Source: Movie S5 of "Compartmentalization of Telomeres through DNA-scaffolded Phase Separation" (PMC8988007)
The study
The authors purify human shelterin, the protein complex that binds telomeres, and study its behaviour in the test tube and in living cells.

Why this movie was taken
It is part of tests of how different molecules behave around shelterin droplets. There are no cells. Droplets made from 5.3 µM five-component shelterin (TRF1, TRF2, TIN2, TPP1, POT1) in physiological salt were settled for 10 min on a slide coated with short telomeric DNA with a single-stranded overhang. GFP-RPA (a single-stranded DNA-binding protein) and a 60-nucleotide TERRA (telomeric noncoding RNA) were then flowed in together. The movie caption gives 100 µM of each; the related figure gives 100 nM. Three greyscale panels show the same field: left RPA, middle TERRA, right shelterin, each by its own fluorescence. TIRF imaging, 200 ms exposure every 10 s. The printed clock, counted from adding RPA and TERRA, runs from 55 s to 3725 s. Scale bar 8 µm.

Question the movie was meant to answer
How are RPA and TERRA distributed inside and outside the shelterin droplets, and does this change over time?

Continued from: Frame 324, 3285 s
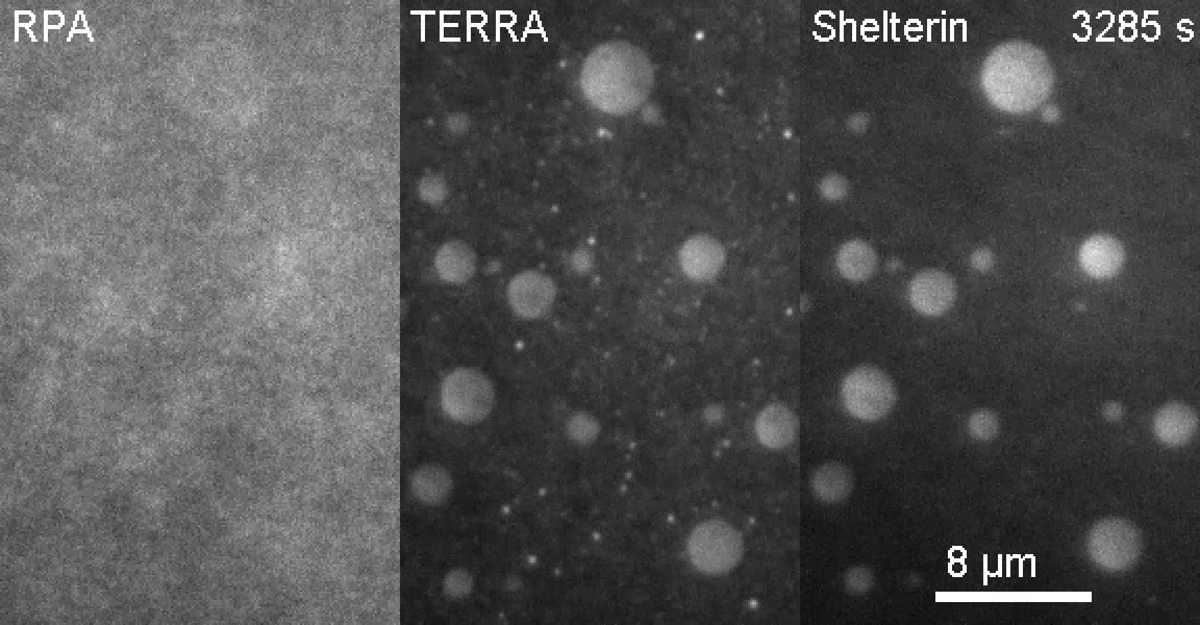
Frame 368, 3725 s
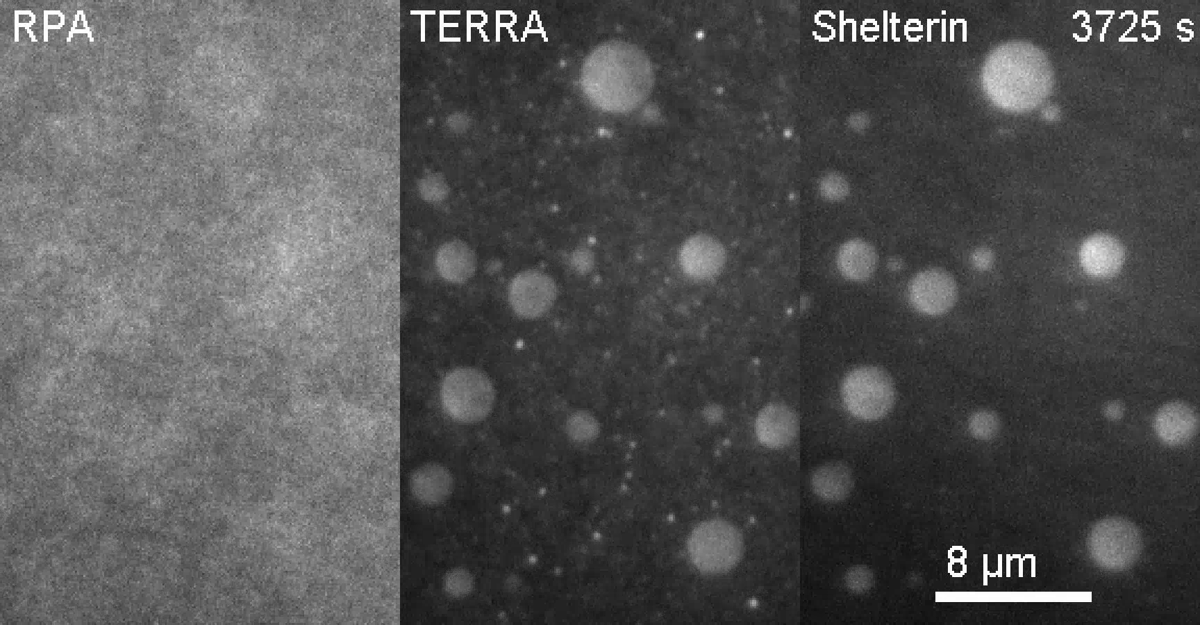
The shelterin droplets end the hour holding TERRA at its plateau and RPA weakly enriched, about 9% above the surroundings in the largest and 5 to 9% in four other large droplets, while several others remain at parity. The RPA disc in the largest droplet is now almost even from centre to edge, so the ring that came first has been filled in. Since RPA reached parity in the largest droplet, most of the larger droplets have gained several per cent over their surroundings while droplet-free places changed by typically less than 2%, so this is a real change at the droplets and not chance mottling. A leak from TERRA does not fit, because TERRA stayed flat meanwhile.

Over the whole movie, the same phase took up TERRA within minutes and kept it at about twice its surroundings or more, while RPA went from strong exclusion through parity to slight enrichment over tens of minutes. TERRA is probably held by many weak contacts, perhaps with TRF2, whereas RPA enters slowly and finds few available sites; RPA bound to overhangs beneath the droplets could contribute. Shelterin droplets stay separate and intact, so none of this needed visible breakdown of the phase. Whether this delay limits RPA at telomeres in cells cannot be judged here.

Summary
Shelterin condenses on telomeric DNA into droplets that treat two single-stranded-nucleic-acid players differently. At 55 s the phase excludes RPA, down to less than half the outside signal in the largest droplet, while TERRA enters faintly, first in smaller droplets. By 255 s TERRA fills the largest droplet without an extra rim, and by 525 s that droplet matches or exceeds many small ones, as expected if RNA enters through the surface and fills different volumes. Repeated binding inside, perhaps to TRF2, or limited RNA supply probably stretches this to minutes. Loading slows by 985 s and stays nearly flat from 1445 s, probably because entry and escape balance.

RPA exclusion weakens steadily and is lost between about 900 and 1900 s in most larger droplets, the last only after 2400 s. RPA appears first as a rim, then fills the largest droplet, and ends 5 to 9% above the surroundings in five large droplets. Shelterin droplets stay separate and intact. One medium-small droplet widens its footprint by about a quarter, mostly in the first 15 minutes, probably by settling on the slide.

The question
TERRA concentrates strongly inside the shelterin droplets; RPA is first excluded, then equal, then slightly enriched. TERRA is faint inside at 55 s, clearly enriched by 525 s and steady from 1445 to 3725 s, with growing numbers of puncta outside. RPA over the largest droplet is 0.44 of outside at 55 s, 0.83 at 525 s, level at about 1445 s and 1.09 at the end; several other droplets stop at parity.

The distribution changes clearly for both molecules. TERRA leaking into the RPA channel is unlikely, since equally bright TERRA puncta on the slide give no RPA signal and RPA rises while TERRA is flat. Whether late RPA sits inside the droplets or on overhangs beneath them is open. With both added together, the movie cannot show whether TERRA helps RPA enter.

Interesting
1. TERRA fills large droplets later, yet without an obvious rim. Entry at the surface or RNA supply may limit uptake, while RNA mixes within. The lag is clear, its cause uncertain. Confocal sections, TERRA dose series and photobleaching of part of a droplet could separate these; the stated 100 µM or 100 nM must be settled, since supply limits only make sense at low dose.

2. RPA turns from excluded to slightly enriched, from the edge inward. It may slowly reach single-stranded DNA in or under the droplets as POT1 lets go, or TERRA may loosen the phase. The reversal is clear, the binding partner is a guess; RPA riding on TERRA is less likely because TERRA puncta attract no RPA. Adding RPA alone, slides without overhangs, unlabelled TERRA, or RPA unable to bind single strands would test it.

3. The small droplet beside the largest stays separate for an hour. Anchoring to slide DNA may prevent fusion, or the material may be slow: in another movie of this study, touching shelterin droplets stick together and round up poorly over minutes. Separation is clear, the reason is unknown. Pushing droplets together with optical tweezers, on DNA-free slides and with or without TERRA, would distinguish these.

